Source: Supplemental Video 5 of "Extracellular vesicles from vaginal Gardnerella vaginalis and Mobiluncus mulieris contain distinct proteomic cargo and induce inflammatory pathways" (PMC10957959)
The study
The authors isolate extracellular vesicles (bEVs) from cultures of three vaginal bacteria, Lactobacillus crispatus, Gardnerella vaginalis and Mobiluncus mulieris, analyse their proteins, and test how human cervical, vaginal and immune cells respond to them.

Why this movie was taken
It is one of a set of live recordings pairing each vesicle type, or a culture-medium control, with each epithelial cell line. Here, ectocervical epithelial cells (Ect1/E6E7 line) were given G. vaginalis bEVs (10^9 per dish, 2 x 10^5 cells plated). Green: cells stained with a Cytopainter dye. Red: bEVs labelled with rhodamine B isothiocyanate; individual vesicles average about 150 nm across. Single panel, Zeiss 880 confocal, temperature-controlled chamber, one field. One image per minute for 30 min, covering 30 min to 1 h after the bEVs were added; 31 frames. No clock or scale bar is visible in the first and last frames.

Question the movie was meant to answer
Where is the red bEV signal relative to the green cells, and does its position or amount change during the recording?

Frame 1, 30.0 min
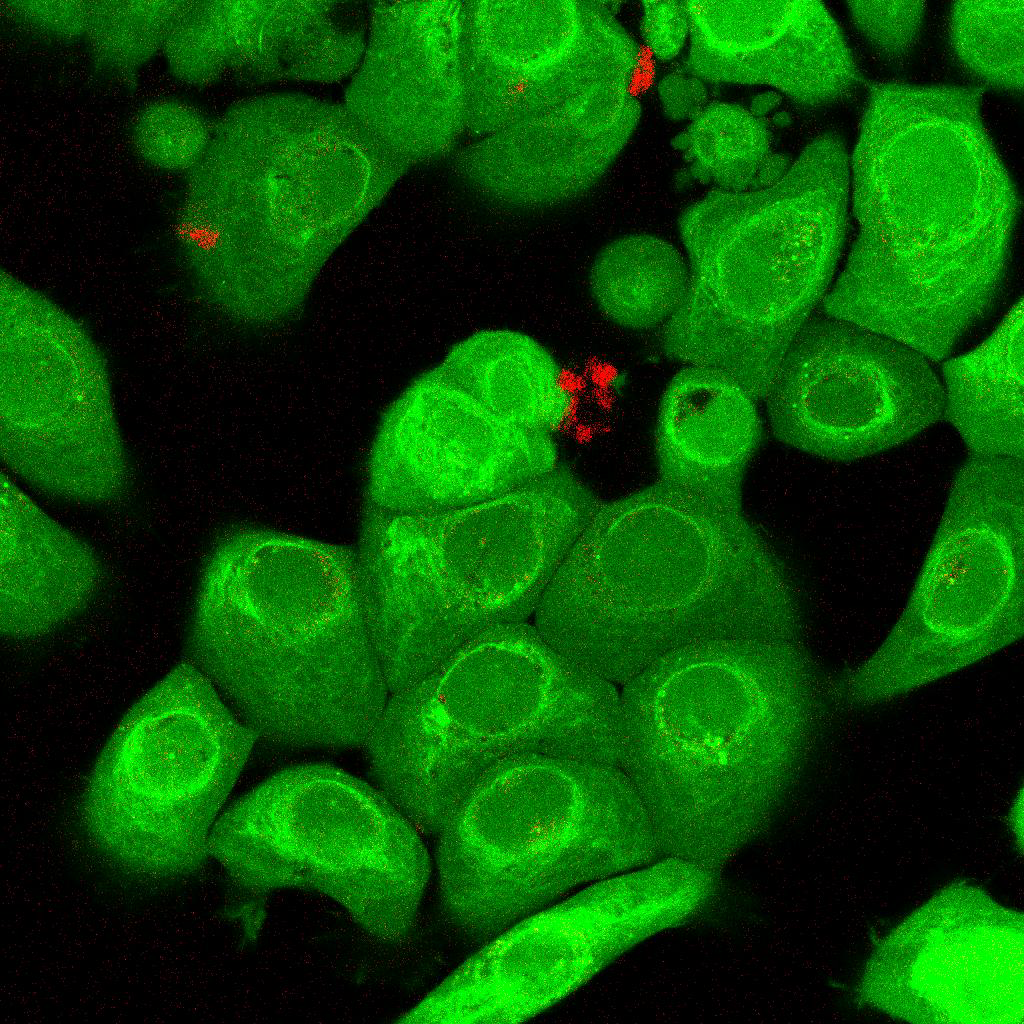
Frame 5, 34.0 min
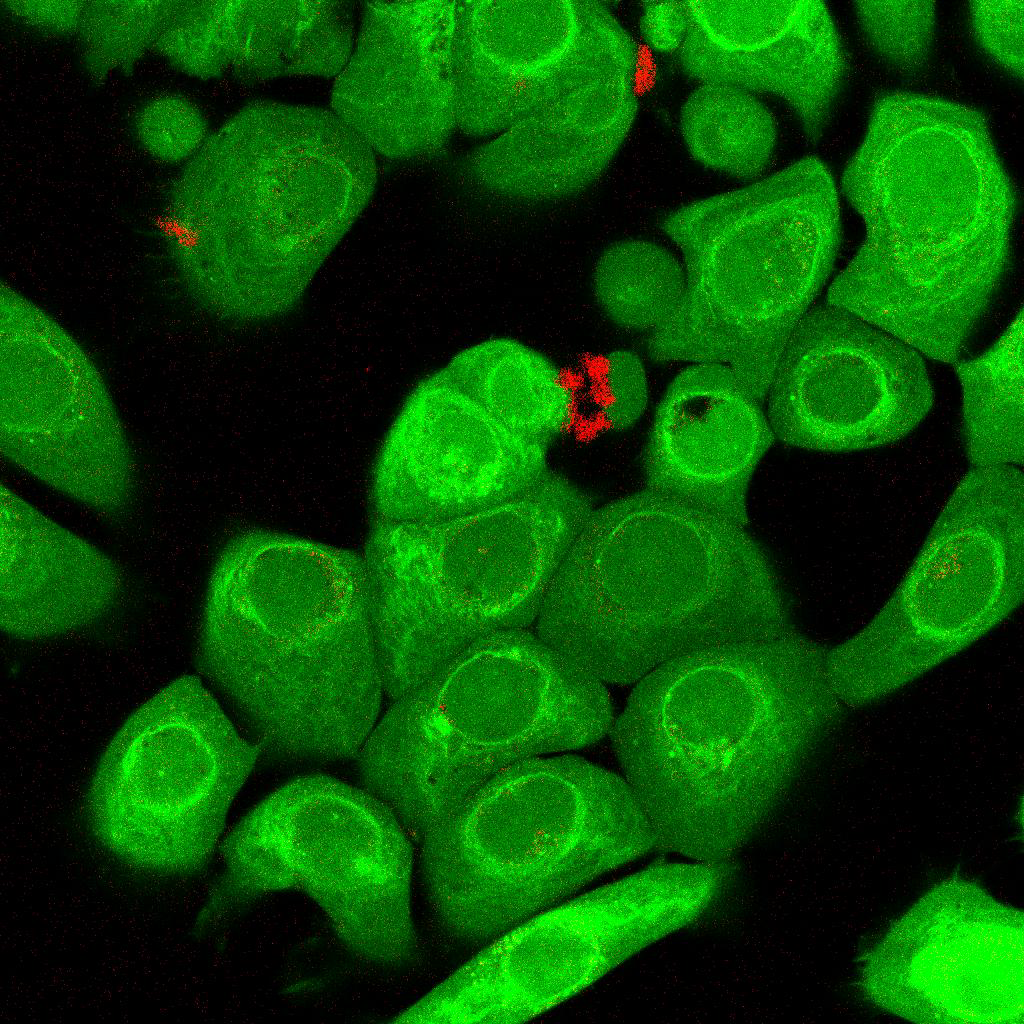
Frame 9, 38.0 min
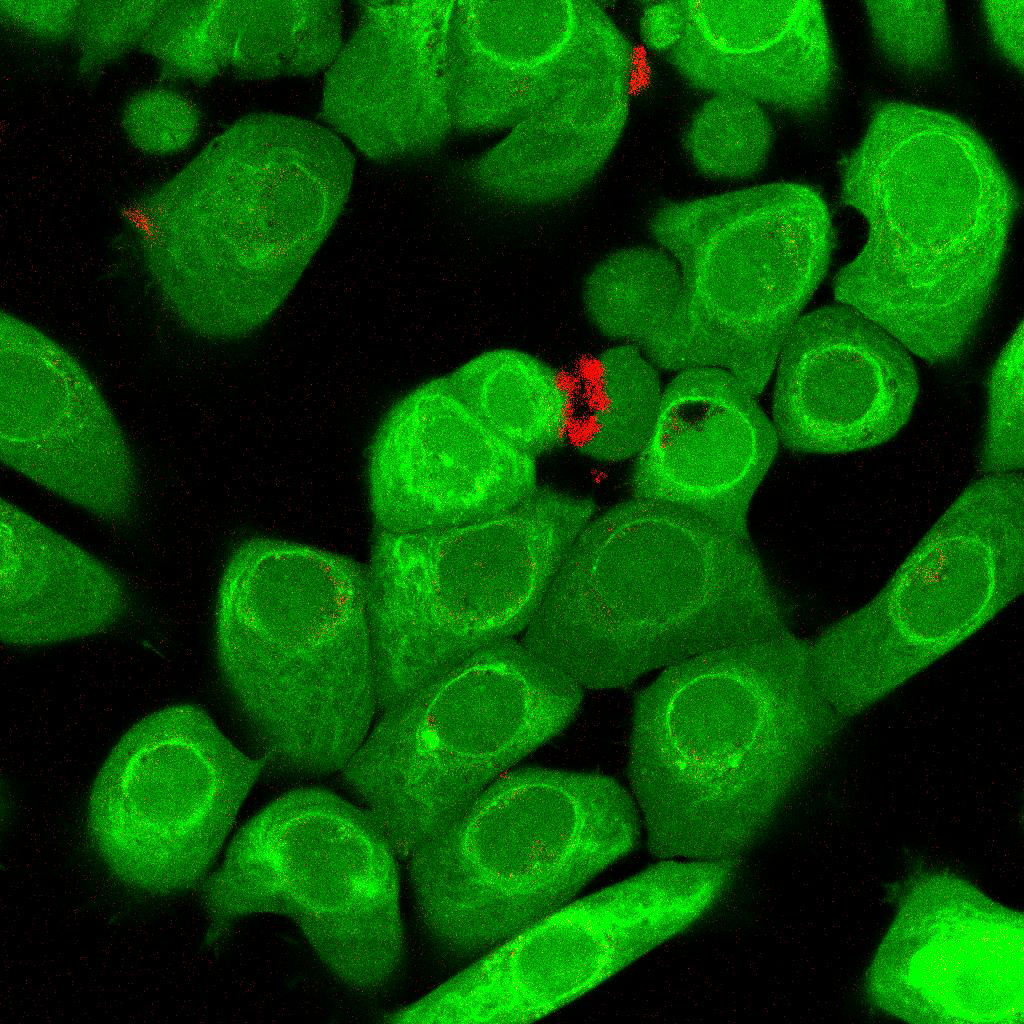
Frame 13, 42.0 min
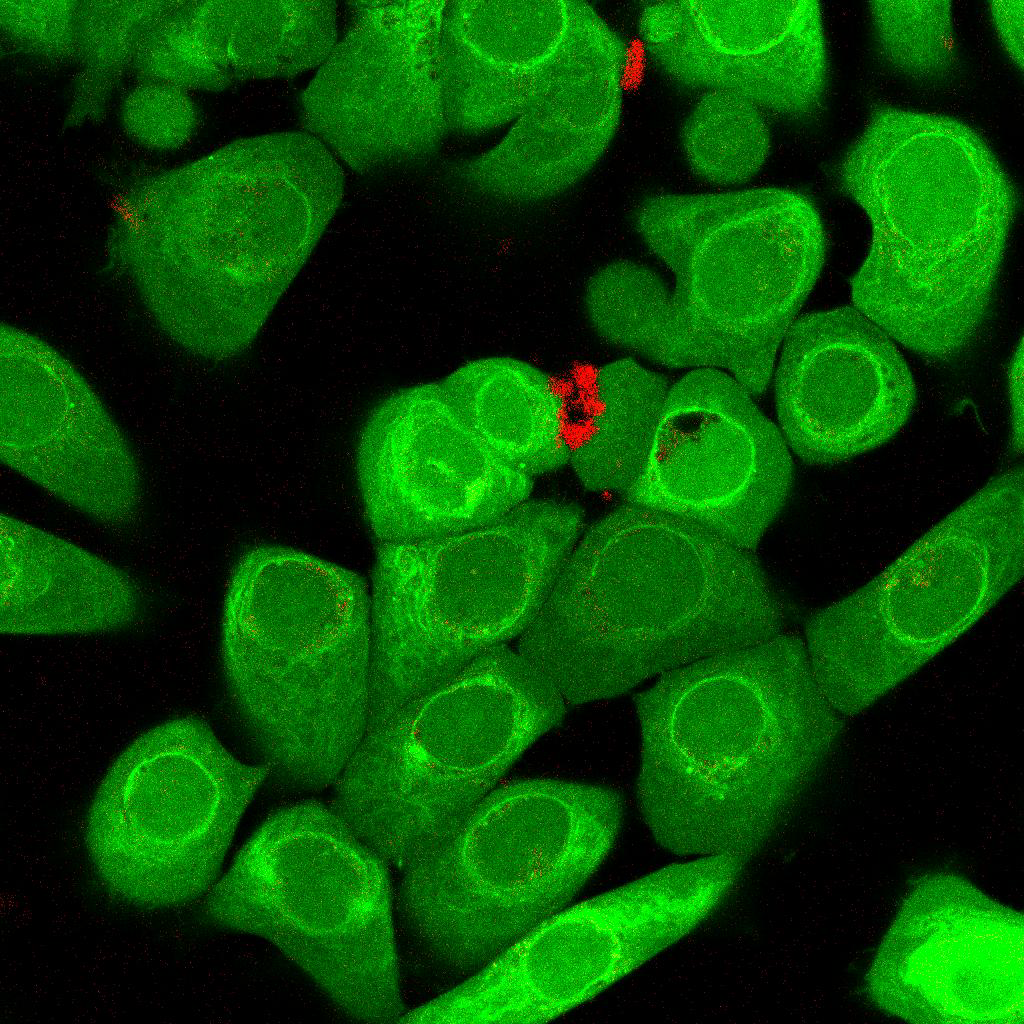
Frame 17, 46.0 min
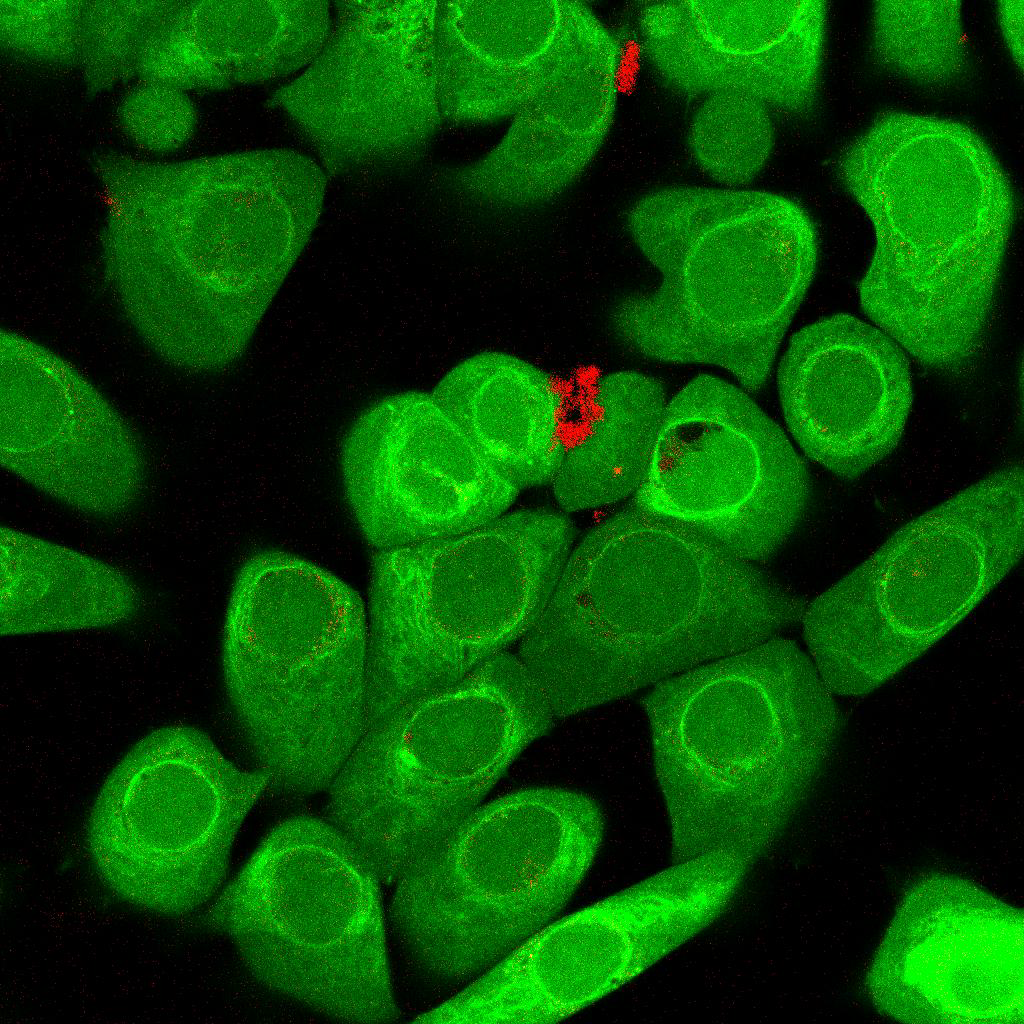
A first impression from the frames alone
Contact with the largest clump does not predict which cells gain bEV signal. Seen: the bright rounded pair touches the clump throughout, yet shows no obvious internal speck build-up. The cell on the opposite side gains a compact spot and a trail, and the next cell, which does not visibly touch the clump in this plane, also gains strongly. Inference: uptake may depend on cell state (rounded versus spreading) or on a local supply of loose vesicles, more than on direct contact. Strong Cytopainter in the pair could hide weak rhodamine in the merged image.

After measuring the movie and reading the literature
Touching a vesicle clump does not guarantee uptake
Of two cells seen touching the biggest clump of bacterial vesicles, one gained much red signal and one gained little, but the movie shows a single optical slice and cannot say whether the difference is true uptake.

The cause of the difference cannot be tested here: there are no z-stacks, no cell-cycle marker, and only four cells around one clump.

What is seen: two cells touch the clump in this slice. One (M, across from the pair) ends with about 116,000 units of excess red and the other (A, of the pair) with 12,000. Two cells do not visibly touch it. The vacuole-bearing cell V ends with 70,000 and the second pair member L with 9,000. So 1 of 2 touching and 1 of 2 non-touching cells gain strongly. Bright green does not hide an equal load: 17 of 18 pasted patches were recovered. The first reader's account needs narrowing: only one pair member touches, both pair cells gain weak red, and V held red in frame 1.

The single slice limits the reading. M is absent at first, appears as a cap, widens, and shows its nucleus near frame 25, so deeper red may simply have come into view. V's nuclear section grew 1.55-fold. But that speaks only to V's early gain: after about frame 16 its nuclear section rose 1.06-fold while its red more than doubled, from 30,000 to 70,000. M's spot also tripled from frame 17 to 25 with steady local green. True accumulation in both is therefore open. The trail near M's edge may have begun as an extracellular patch that the edge met; continuity is inferred.

Elsewhere, I compared static internal red with contact, not gain. Three of four testable movies showed no detectable difference and one (Video 2) showed more in touching cells, over 41 touching and 83 non-touching cell-frames that are not independent. Most touching cell-frames, 32 of 41, did contain internal red, and in two movies the measure tracked green brightness. One Video 8 cell with a clump at four viewed frames had only a faint perinuclear ring, but it was picked by eye. Of six clump-free discs in the main movie, four rose and two fell. This supports only "contact does not guarantee strong loading", not "contact does not matter".

The paper reports rapid uptake and peripheral aggregates, without a contact comparison in the passages, Fig. 3 or Supplemental Fig. 2. That supplement also labels this field endocervical, against the movie legend, so the cell line is uncertain. The nearest work opened, PMC6538724, already shows uneven nanoparticle loading between cells governed by more than arrival at the membrane. What remains new is a small bacterial-vesicle example, of low interest.

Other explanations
1. Cell state (rounded cells internalise less). For: 2 of 2 rounded pair cells end 3.5-17-fold lower per pixel. Against: n = 2; both gain weak red; V itself looks rounded at f1; nuclear envelopes look interphase-like; no marker. Untested. 15%.
2. M and V truly fed by the clump, its satellite patch, or out-of-plane contact. For: the satellite lies at M's edge and red later joins M's spot; V's late gain exceeds what its nuclear section explains. Against: V has red at f1, before visible contact. 22%.
3. Bright green hides rhodamine in the pair. Against: 17 of 18 pastes recovered; original raw channel unavailable. 4%.
4. Bleed-through or codec noise. Red rises with green, so part of the weak A/L signal may be this; not M or V. 4% for the whole contrast.

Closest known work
Nearest opened: PMC6538724 (opened). Nanoparticle dose varies widely between cells, depends on number of loaded endosomes and cell area, and is not set by arrival at the membrane alone. Same: uneven loading. Differs: synthetic particles, thousands of cells, no aggregates beside named cells. Left as new: only the bacterial vesicle example, with 4 cells around 1 clump.
PMC5390292 (opened): nanodiamonds anchored but not internalised. Same: attachment separable from entry. Differs: set by particle shape.
PMC7015872 (opened): Bacteroides OMVs endocytosed, perinuclear. Differs: no contact analysis in the passages read.
PMC10957959 (source, opened): clumps and internal signal, no contact analysis.
PMC11903687 and PMC5601673: abstract openings only.

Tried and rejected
Masking by bright Cytopainter (17 of 18 pastes recovered). Uniform focus drift: covered area only 0.62 to 0.60, 8 of 10 reliably traced nuclei change 0.93-1.17x. Axial change as the whole cause of V's gain: fails after f16. Repeated frames: none. Automatic contact test in the main movie: failed, 1 touching of 18 cell-frames. Steady gain in all clump-free cells: not so; of 6 nuclei-centred discs with no clump contact, H, B2, E and G rise and B1 (0.73x) and D (0.92x) fall; B2's disc may include the satellite edge. Literature search for bacterial vesicle uptake against aggregate contact: no direct match in 6 searches.

